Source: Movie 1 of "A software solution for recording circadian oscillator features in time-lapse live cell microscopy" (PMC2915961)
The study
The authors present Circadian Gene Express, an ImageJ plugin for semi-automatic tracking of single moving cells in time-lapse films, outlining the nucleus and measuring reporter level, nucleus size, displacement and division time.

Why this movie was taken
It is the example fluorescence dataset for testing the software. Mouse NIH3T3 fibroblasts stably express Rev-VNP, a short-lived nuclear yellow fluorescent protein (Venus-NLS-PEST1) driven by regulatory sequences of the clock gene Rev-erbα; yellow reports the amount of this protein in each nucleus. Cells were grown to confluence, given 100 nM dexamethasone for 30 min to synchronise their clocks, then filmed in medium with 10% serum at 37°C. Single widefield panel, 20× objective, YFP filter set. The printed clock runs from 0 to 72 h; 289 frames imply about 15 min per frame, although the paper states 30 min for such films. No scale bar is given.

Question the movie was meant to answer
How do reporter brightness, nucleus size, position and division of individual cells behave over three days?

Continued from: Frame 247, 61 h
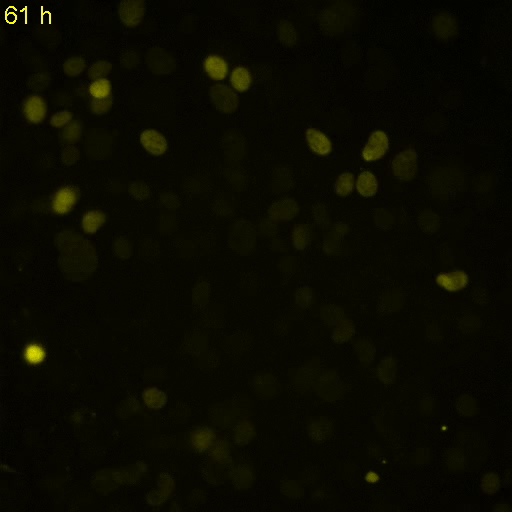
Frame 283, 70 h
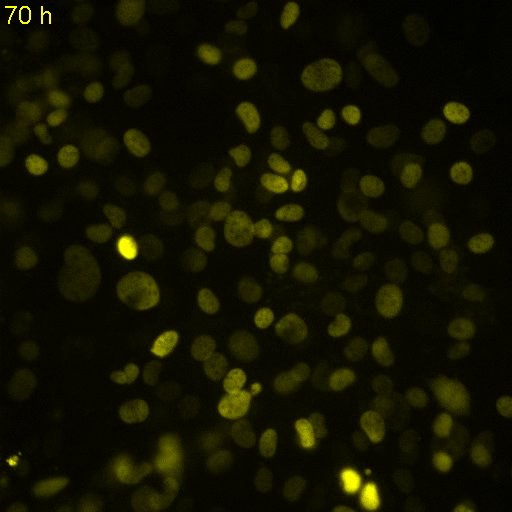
The fibroblasts now join a third broad Rev-VNP rise, so rhythmicity persists three days after dexamethasone. Most faint nuclei across the centre and lower field emerge between 64 and 67 h and keep brightening to 70 h, consistent with renewed CLOCK-BMAL1 drive. The very large central nucleus does so at roughly constant size, pointing to synthesis. The field regains a given brightness about 24 h after its last rise. The early upper pair peaks near 64-66 h, then fades, confirming spread phases.

Two divisions occur in the upper centre. One faint nucleus gives a small pair by 63 h; another spreads into haze from 64.5 h and yields two compact nuclei an hour later. Members of each pair then brighten together, as sisters sharing phase would.

At 68 h one spread left-hand cell abruptly loses about two thirds of its nuclear signal into a spindly cytoplasm, then refills the same single nucleus within about half an hour. This is probably interphase nuclear envelope rupture and repair, as NLS reporters reveal in other cells (PMC8657813).

The saturated lower-left cell clears its reporter smoothly without fragmenting, favouring late phase over death. A compact nucleus left of centre and a lower-right pair instead climb into saturation, through strong synthesis or rounding. A granular body at the lower-left edge is probably apoptotic debris.

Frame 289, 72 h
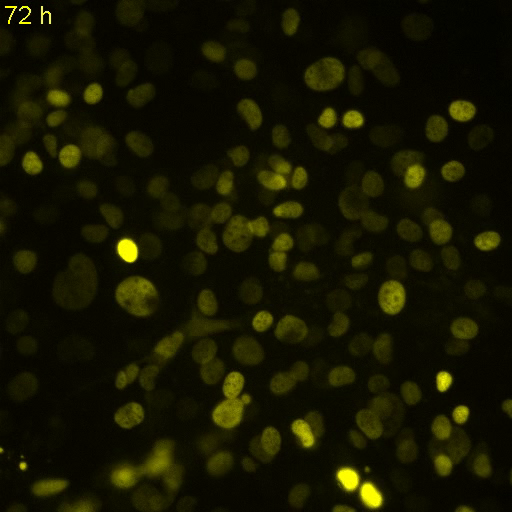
The fibroblasts end the film high in their third cycle, with more of the field still brightening than fading, so a population peak is not yet clear. Leaders near the top fade without swelling, while a large nucleus right of centre brightens at similar size with sharper dark spots, indicating continued synthesis. Both trends at once again point to separate phases.

One cell at lower right completes mitosis. Its broad haze becomes irregular near 71 h, and within about 15 minutes two compact daughters lie well apart. They brighten over the next half hour, probably by re-importing released reporter.

The left-hand cell that leaked at 68 h does so again. Its nucleus, refilled and still pointed at one end at 70 h, loses more than half its brightness in the last half hour as Rev-VNP fills the long, spindly cytoplasm, revealing the whole cell shape. The nucleus keeps its outline and the cell stays spread. With the earlier leak and recovery, this makes repeated interphase envelope rupture, perhaps from mechanical strain, much likelier than mitosis. Such a drop reflects relocalisation, not the clock.

The saturated lower-right pair stays intact, leaving its fate unresolved.

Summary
Each fibroblast runs its own roughly daily clock. In the known circuit, CLOCK-BMAL1 drives the Rev-erbα promoter until PER-CRY repression returns. PEST-directed destruction lets Rev-VNP fall soon after synthesis drops, so nuclear brightness follows promoter output with a lag. After dexamethasone, most nuclei dimmed for hours to a low point around 10-14 h, probably because the promoter was repressed. Two cell families restarted early, at 10-14 h. The population rose from about 16 h, peaked near 23 h and fell to a trough at 34-36 h. It peaked again near 48 h, fell to a third trough around 58-61 h, and was still high, with more of the field rising than falling, at 72 h. The field's cycles are thus about 23-25 h long. The repeated recoveries rule out bleaching as the sole cause of dimming. Phases stayed hours apart, so rising and fading cells often lay side by side. Meanwhile cells crawled, divided despite confluence, and some probably died.

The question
The movie answers it partly. Brightness is clearest: individual nuclei rise and fall about daily, though saturation clips the brightest, and at least one cell rose twice within eight hours. Nuclear size mostly stays steady while brightness changes severalfold, so swelling or dilution cannot explain the rhythm; daughters start small and enlarge. Cells move throughout, sometimes by more than a nuclear length within two hours (45-47 h), and daughters separate. Divisions recur and are clear around 3-5, 8-9, 12-13, 18-26, 36-37, 49-50, 63-65 and 70-71 h: the nucleus becomes haze, then, usually within an hour, two compact bodies. Those at 3-5 h came while reporter was falling, so high reporter is not required. Overlap, defocus, cells leaving view and the missing scale prevent complete lineages, periods or speeds from being read by eye.

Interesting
1. Two neighbouring families near the top rose hours before the population, divided at 12-13 h and were brightest near 17 h; a pair born at 37 h peaked at 40-41.5 h. These 4-5 h gaps match other NIH3T3 work, where Rev-erbα reporter peaks follow division by about 5 h and division shifts the clock (PMC4299496). Yet one mother brightened before mitosis, and a daughter born near 8.75 h was still climbing at 19 h, so reset by division is plausible but unproven, and shared inherited phase remains possible. Tracking lineages from before dexamethasone, with a separate cell-cycle reporter, would test this.

2. One left-hand cell spilled nuclear reporter into a spindly cytoplasm at 68 h, refilled its nucleus within about half an hour, and spilled again near 72 h. Repeated interphase envelope rupture with repair, perhaps from strain, is likely. A cGAS or BAF reporter should mark the breach; confinement or lamin A/C loss should make such events commoner.

3. Some compact nuclei saturate when most cells are dim. One pair then fragments (43-47 h), whereas another such nucleus clears smoothly. Rounding or stalled proteasomal turnover before death could mimic a clock peak; fragmentation is strong evidence for death, the mechanism is a guess. A further cell turned to haze at 45 h and disintegrated by 49 h without daughters, so a haze alone does not prove division. A stable nuclear marker, a caspase reporter and measured Rev-VNP decay would separate these.

